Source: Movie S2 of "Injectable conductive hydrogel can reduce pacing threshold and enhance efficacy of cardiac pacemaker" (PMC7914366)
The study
The authors inject a conductive hydrogel (PAMB-G) or plain gelatin into rat heart muscle where a pacing electrode is inserted, and test how the material at the electrode-tissue interface affects electrical pacing.

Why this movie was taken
It is the gelatin control; other movies cover electrode-only and PAMB-G hearts. An explanted, Langendorff-perfused adult Sprague Dawley rat heart is loaded with the voltage-sensitive dye di-4 ANEPPS, with contraction blocked by 2,3-butanedione monoxime. Gelatin is injected at the ventricular apex and the cathode inserted there; stimulation is 0.5 V, 6 Hz, 4 ms pulses. One pseudocolour panel shows the processed optical signal; the colour bar runs from about -3 to 3 with no printed unit (possibly phase in radians, not stated). Uniform green at the right corners appears to be outside the heart. Authors' overlays: 'APEX', 'Electrode' with a small arrow, a black circle for the gelatin injection area, and a large black arrow for their reading of activation orientation. Frame interval and spatial scale are not given.

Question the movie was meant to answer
How does electrical activity behave around the injected area and across the imaged heart surface during 0.5 V stimulation?

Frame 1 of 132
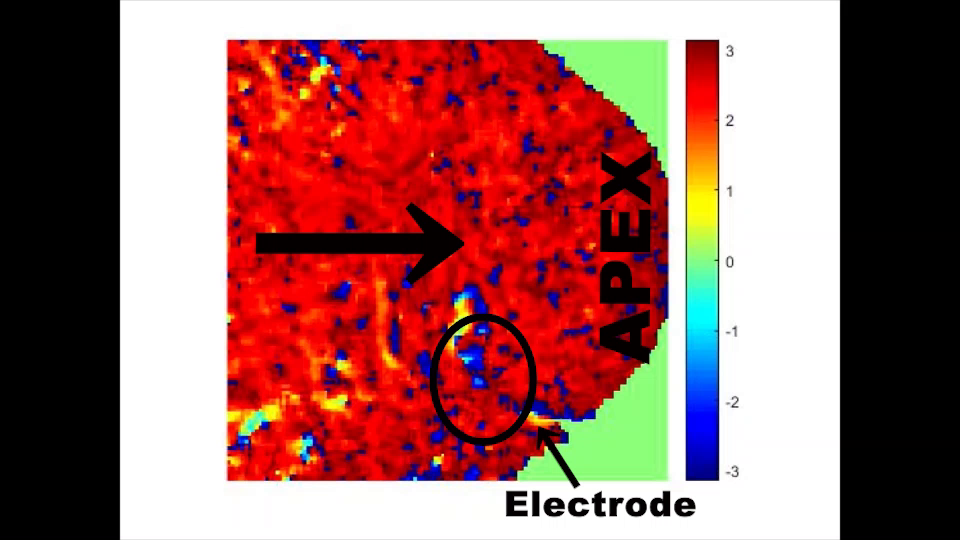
The ventricular wall of this explanted rat heart is a sheet of myocytes joined by gap junctions, so an action potential started in one group of cells can depolarise the next and spread as a wave. Normally the conduction system delivers excitation through Purkinje fibres. Here a cathode near the apex offers a rival start site, but at 0.5 V it must bring enough neighbouring myocytes to sodium-channel threshold through the injected gelatin. If it captures, activation should spread away from the electrode; if it fails, the heart's own rhythm should set the direction. Di-4 ANEPPS reports membrane voltage, and the blocked contraction limits motion artefact.

At this moment most of the surface is in a similar electrical state, with values around 2 to 3 from the basal side to the apex and no wavefront leaving the electrode. If the scale is phase, the scattered specks near -3 are almost the same state, split by the wrap at ±π. Myocardium at the gelatin's upper border, beside the electrode and in basal patches departs from this, perhaps through local delay, injury or weak signal. One frame cannot show direction or capture; the large arrow toward the apex is the authors' reading.

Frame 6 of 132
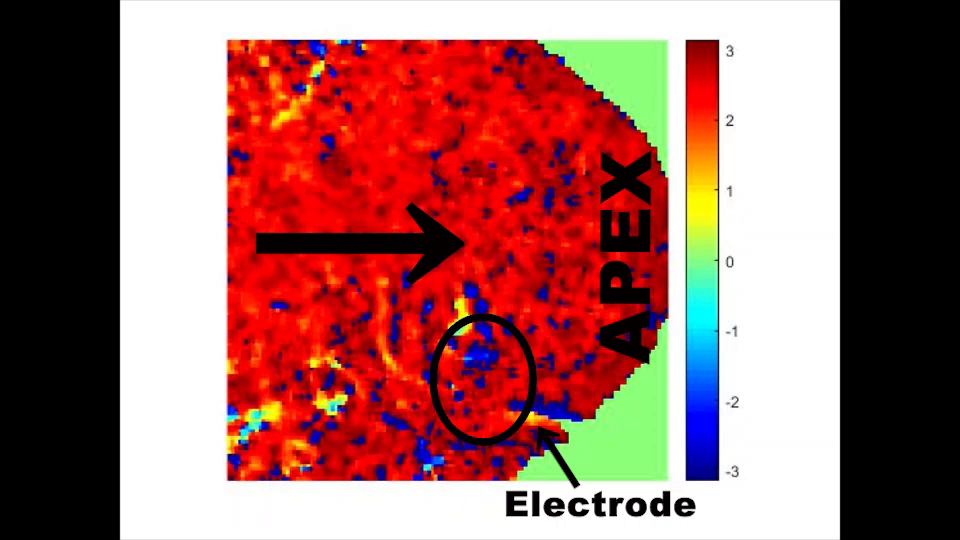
The ventricle stays in one shared electrical state: most myocytes still read about 2 to 3 from the basal side to the apex, and no front leaves the electrode or enters from the base. This is probably the interval between activations, when the membranes are near rest, although the scale's sign convention is not given. So there is still no evidence for or against capture at 0.5 V.

The myocardium in the upper half of the gelatin area and along the tissue edge beside the electrode remains out of step. There, the patches near -2 to -3 become slightly more continuous but do not spread into neighbouring muscle as a regenerative action potential would. Their fixed position, like that of the curved strip on their basal side and the basal patches, favours a local cause, such as needle injury, displaced muscle, vessels or poor dye signal. The scattered specks elsewhere change without a consistent direction, as expected of noise around a phase wrap.

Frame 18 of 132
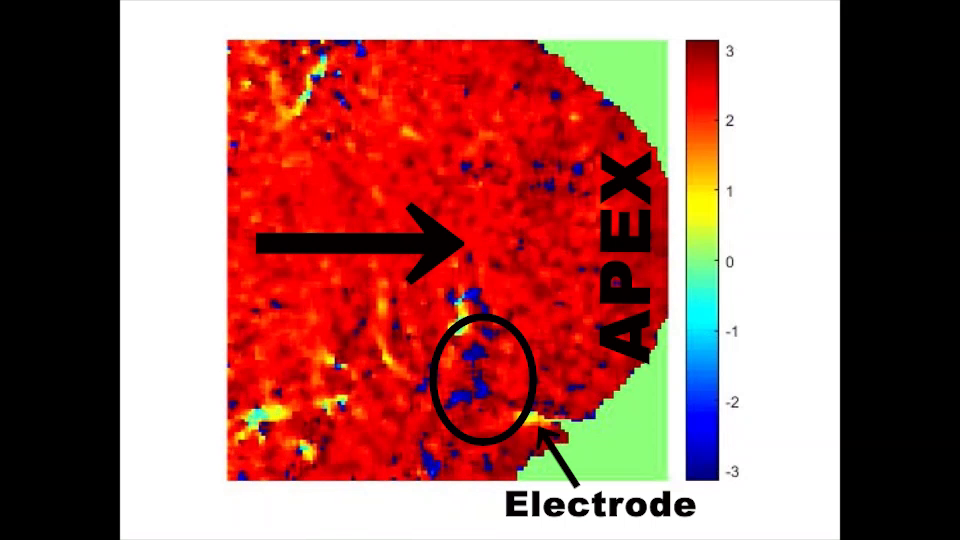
The ventricle remains between activations: myocytes from base to apex still share values near 2 to 3, and no front crosses them from either end. The muscle has become more uniform, with fewer specks near -3, especially toward the apex. If this is phase, the tissue has probably drifted slightly away from the ±π wrap, where noise flips the sign; a steadier optical baseline would look similar.

The out-of-step column in the gelatin area lengthens toward its lower half, then thins and breaks up without recruiting the surrounding muscle. The strip near -3 beside the electrode also shrinks. My earlier "fixed position" therefore suits the curved strip and basal patches better than these two sites. A captured beat should grow outward through gap junctions, so this looks more like weak or slightly delayed local signal in disturbed tissue. It does not yet show failed capture, because without a frame interval we cannot tell whether a 6 Hz pulse fell within this stretch.

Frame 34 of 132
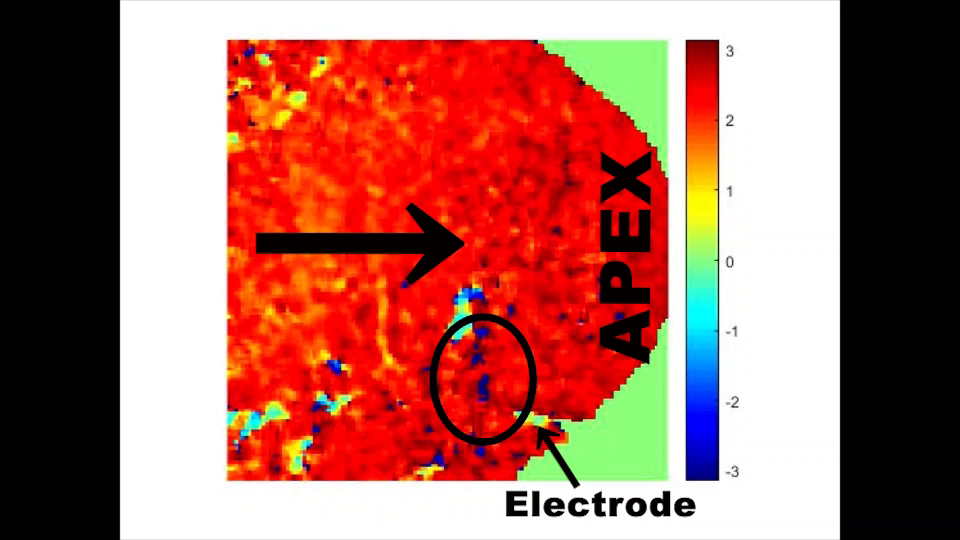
The ventricle is drifting out of its shared state, and the basal myocytes move slightly faster. Muscle in the basal half slips from about 2.4 to 2.1 and apical muscle from about 2.7 to 2.5, so a faint base-to-apex gradient that was already present steepens without forming an edge. This could be the first sign of the next activation reaching the basal side earlier, from the heart's own rhythm or another basal source. Because the apex moves too, slow baseline drift or uneven recovery could contribute, so direction remains unproven.

The cathode has not visibly recruited its neighbours: the column in the gelatin area is reduced to a thin broken line, and the tissue beside the electrode stays mixed without spreading. At the gelatin's upper border, the basal limb of the patch passes from about 1 toward 0 and -1. It moves the same way as the basal muscle but further along, so it could be a small local depolarisation that fails to spread; weak signal in disturbed tissue would look similar. The upper basal strip breaks into broader patches near 1, so I was wrong to call all the basal patches fixed.

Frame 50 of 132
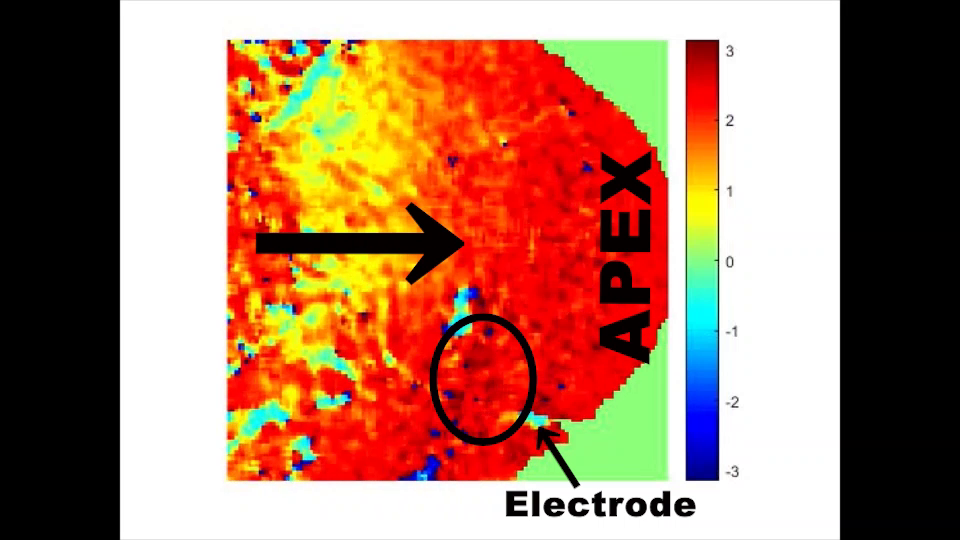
The basal myocytes are now leaving the shared state well before the apex, as expected if the next activation starts away from the cathode. The earlier gradient deepens slowly, then faster: upper basal muscle falls from about 2.1 to 0.6, central and lower basal muscle from about 2.1 to 1.5, and streaks near 0 to -1 lie on the upper side. The band's apical border moves toward mid-ventricle while the apical muscle stays near 2.4. This growth weakens slow drift as the explanation.

The band starts a little inside the basal limit of the view, where the muscle remains a mix of values near 2-3 and specks near -3. The wave may surface here from below, although poor signal at that edge could hide an earlier start. A base-side start is not the usual surface pattern in mice, whose left ventricle mostly activates first at the apex, with about 30% of hearts breaking through higher (PMC7957598). So it argues against this cathode more strongly than it proves normal conduction.

The cathode still recruits no spreading region. The column in the gelatin nearly disappears; the patch at its upper border, now about 0 to -1 on its basal limb, and the one beside the electrode run ahead of their neighbours but stay confined.

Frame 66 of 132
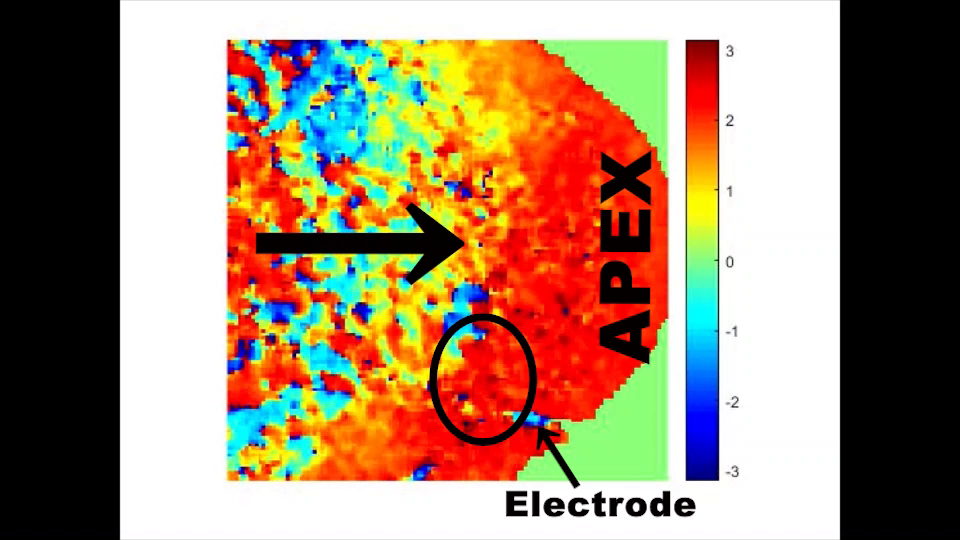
The activation now travels from base toward apex, away from any start at the cathode, so something on the basal side, probably the heart's own rhythm, is driving this beat. In the upper basal muscle the same cells pass from about 0.6 through 0 to between -1 and -2, while the band near 1 moves into the mid-ventricle. The resulting order, most advanced at the base and least at the apex, fits a wave passed from myocyte to myocyte far better than drift. The upper flank leads, its apical part already easing toward 1.5, while most apical muscle stays near 2-2.5.

The gelatin area is being reached from its basal side: muscle just inside that border starts to shift, while the side facing the electrode holds near 2.2. The patch at its upper border, ahead of its neighbours until now, moves to about -1 to -2 and is being joined by the arriving front from the basal side. The muscle on its apical side stays near 2, so the patch has not launched a wave of its own. The electrode patch, now from about 0 to -2, also stays confined.

Behind the leading edge the muscle is a mosaic, with about two fifths of the basal half still near 2-3. Uneven dye signal or noisy phase estimates probably explain this better than true conduction block, but the frames cannot separate them.

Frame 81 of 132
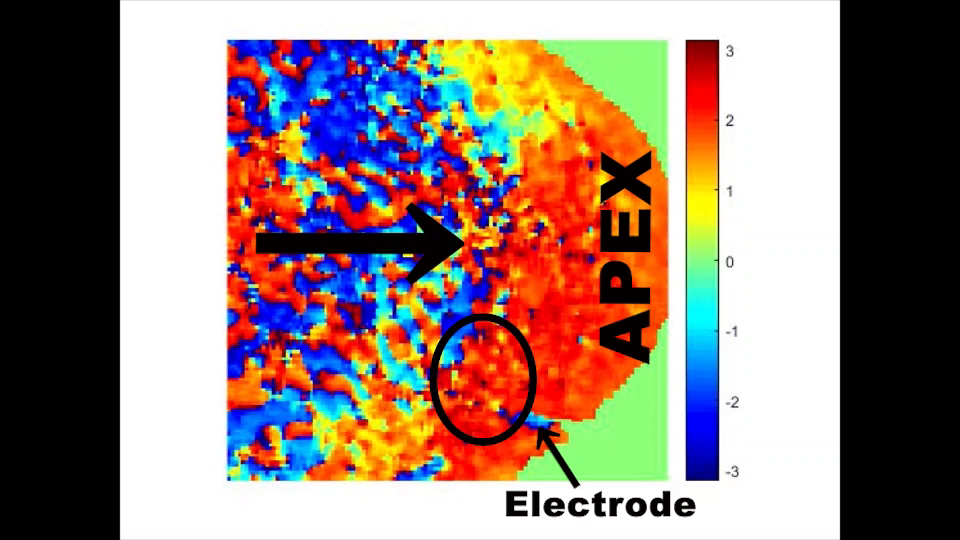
The base-to-apex activation keeps advancing, and myocytes already engaged in the basal half are moving later in their cycle. The upper basal muscle passes from about -1 to between -2 and -3, and the muscle next to it toward the apex falls from near 0 to about -2. The upper flank still leads: the point where muscle passes through 0 moves apically by nearly a fifth of the imaged width. Lower basal muscle follows as a patchwork, with about half of it now below 0, much of it at -1.5 or lower, and two fifths still above 1.5.

Many basal cells near -3 now lie against cells near 3. If this is phase, the gap across the wrap is small, but nearly nine in ten of the basal sites still reading high have not passed through 0 at all. The mosaic is therefore mainly muscle that lags or gives weak signal, not cells finishing the cycle.

Apical muscle eases only from about 2.3 to 2.1, while its outer rim falls to about 1.6-1.9. The whole rim shifts together and is not centred on the electrode, so it looks more like edge signal than capture. The front now lines the gelatin's basal border and has merged with the patch there; the interior stays mostly near 2-2.5 with new specks near 1, and the electrode patch remains confined. A source on the basal side remains the better explanation.

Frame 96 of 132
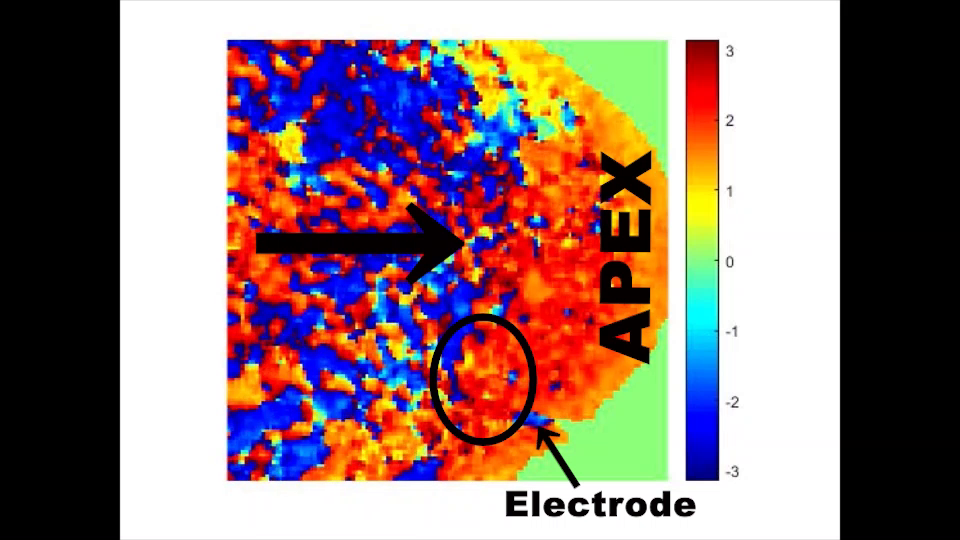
The base-to-apex wave is still moving but slowing, most clearly along the upper flank, where the myocytes carry a continuous sequence from about -2 through -1 and 0 to 1. The point passing through 0 shifts apically by about a tenth of the imaged width, against nearly a fifth in the previous stretch, and the upper basal muscle behind it becomes more uniform near -2.5. The lower basal muscle follows, losing many patches near 0 to -1. In the central basal muscle, more cells read about 2, but about three quarters of these never passed through 0. They are mostly lagging or weak-signal muscle, with a minority that has completed the cycle.

The middle of the ventricle is harder to read. There, cells near ±3 meet apical muscle near 2-2.5 with few intermediate values between them. If this is phase, that border could be a small difference across the wrap rather than a sharp activation front.

Most apical muscle holds near 2.1; only its outer rim eases, from about 1.6-1.9 to 1.2-1.5. The gelatin area changes chiefly along its basal border, which now reads -2 to -3, while its interior stays near 2 with scattered exceptions. The electrode patch remains small and recruits no neighbours, so capture remains unsupported.

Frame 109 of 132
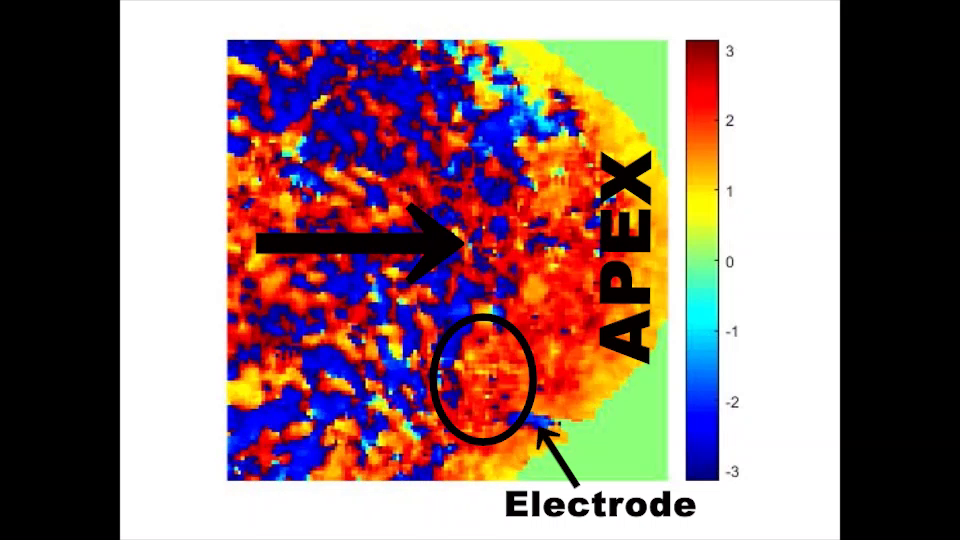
The activation nearly stops advancing on the upper flank, while the myocytes it reached first are returning to the shared state. The point passing through 0 shifts by only about 2% of the imaged width and stays short of the outer apical rim, although the muscle just behind it goes on from about 0 to -1 to between -2 and -3. Conduction may be failing or turning out of view there, or the apical muscle may give too little signal to show the wave; the frames do not decide. Behind it, the upper basal muscle loses its uniformity near -2.5 as patches of 2 to 3 open within it. About four fifths of these patches passed through the whole sequence first, so here the mixture is mainly cells crossing the wrap and closing their cycle.

The outer apical rim eases from about 1.2-1.5 to 0.9-1.3, by a similar amount all the way round. That even, steady shift favours a property of the edge signal over a wave arriving from one side.

The gelatin interior becomes more even, near 2-2.5, losing some of its specks near 1, and its basal border stays near -2 to -3. The electrode patch stays confined near -2 to -3, and still no front spreads from the cathode.

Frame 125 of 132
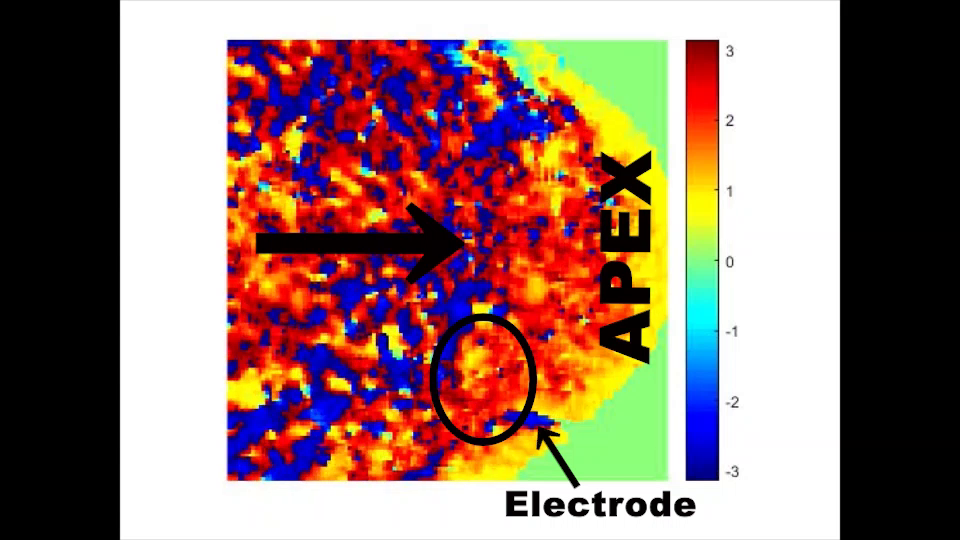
The upper basal myocytes are finishing their cycle and returning to the shared state, while no front has yet crossed the apex. Areas near -2 to -3 break into islands as values of 2 to 3 spread between them, and nearly nine in ten of the upper basal sites now reading high went through the whole sequence first. In central and lower basal muscle only about half did, so there the similar-looking mixture combines recovered cells with muscle that never visibly activated. On the upper flank, intermediate values near 0 to -1 shrink to a small remnant with almost no further advance, as the trailing part closes on a leading edge that has stalled.

The outer apical rim eases further, to about 0.5-0.9, and muscle along the edge below the gelatin also eases, to about 1.3. Most apical muscle stays near 2 and never shows the basal sequence through 0 to -2. My base-to-apex reading therefore rests on the basal half and upper flank; the apex may activate later or give weak signal.

A patch near 1 grows inside the gelatin, just basal to its centre, so not all such values there were brief noise. It lies away from the electrode, whose own patch stays confined, so capture remains unsupported.

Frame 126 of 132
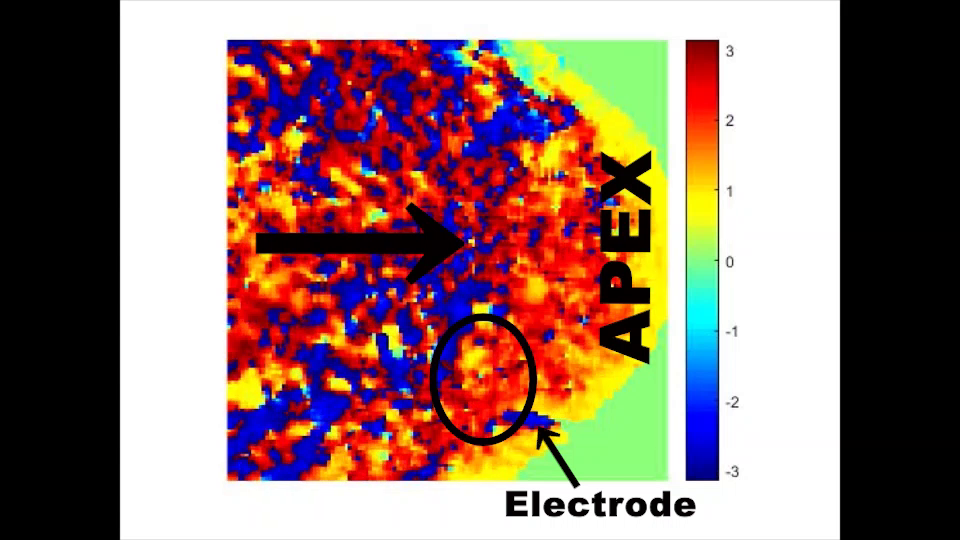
The ventricle does not visibly change state over this single frame step. The basal half still holds islands near -2 to -3 among muscle at 2 to 3, and the differences at their edges are no larger than flicker. Most apical muscle stays near 2 and the outer rim a little below 1. The patch inside the gelatin and the confined electrode patch also hold, with no front leaving the cathode.

The islands keep nearly the same shapes and places, so the raggedness is not independent noise in each frame. It more likely reflects lasting local differences in dye signal or phase estimate, small timing differences between myocyte clusters, or noise smoothed over time by the processing. The stillness also suggests that one frame covers only a small part of the cycle, so it adds no evidence for or against capture.

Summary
Ventricular myocytes pass action potentials to one another through gap junctions, so the order in which regions change state shows where a beat began. Only frame numbers are available for timing, and frames 127-132 are blank. In frames 1-18 most of the ventricle shared values near 2-3, probably between activations. By frame 34 the whole surface had drifted down slightly, the basal half a little faster (about 2.1 against 2.5 at the apex). By frame 50 the upper basal muscle had reached 0.6, and at frame 66 about -1 to -2, while the apex stayed near 2-2.5. The sequence then ran along the upper flank toward the apex, slowed, and almost stopped after about frame 96, short of the apical rim. Upper basal cells completed nearly a full cycle by frame 126, if the scale is phase. About half of central basal and two fifths of lower basal muscle never did. Most apical muscle stayed near 2; its outer rim eased steadily and evenly to about 0.5-0.9. The patches at the gelatin's upper border and beside the electrode ran ahead of their neighbours but launched no spreading wave.

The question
The movie answers this partly. Activity moves from the basal side toward the apex, clearest in frames 42-96, and no front leaves the cathode. The companion PAMB-G movie shows what capture looks like: the same fall in values starts on the electrode side and crosses the view. The electrode-only heart instead activates toward the electrode, as here, so failure at 0.5 V is not special to gelatin. The authors read this movie as unchanged autonomous rhythm with a local depolarisation in the gelatin area. The frames fit that, with the patch at the gelatin's upper border as the likeliest candidate, though weak signal would look similar. The front reaches the gelatin's basal border (frames 66-96), while its interior stays mostly near 2, with a small patch near 1 late on. If the beat is no faster than 6 Hz, at least one pulse probably fell within it, but without stimulus markers, a frame interval or an ECG the movie cannot prove failed capture. A base-side surface start is also not the usual pattern in mice, whose left ventricle mostly activates from the apex (PMC7957598), so it excludes this cathode better than it proves normal conduction.

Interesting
1. The upper flank leads the rest of the ventricle (frames 50-96), then stalls. Excitation may surface early there, or fibre direction may speed conduction; the stall could be failing conduction or weak apical signal. Confidence is good for the lead and stall, low for the cause. Activation maps over several beats, with fibre histology, would test this.

2. Most apical muscle, including the gelatin interior, never shows the basal sequence through 0 to -2, whereas in both companion movies the front crosses most of the view. It could activate after the movie ends, conduct poorly or give weak dye signal. The difference is clear, its cause uncertain. A longer recording with raw traces, and pacing at higher voltage, would separate these.

3. Myocardium at the gelatin's upper border and beside the electrode is ahead of its neighbours before the wave arrives (frames 34-58), and stays confined until the front joins the border patch. It could be a subthreshold or blocked local depolarisation, needle injury or poor signal. Confidence is low. Recording with the stimulus switched off, a needle-only control and histology would help.

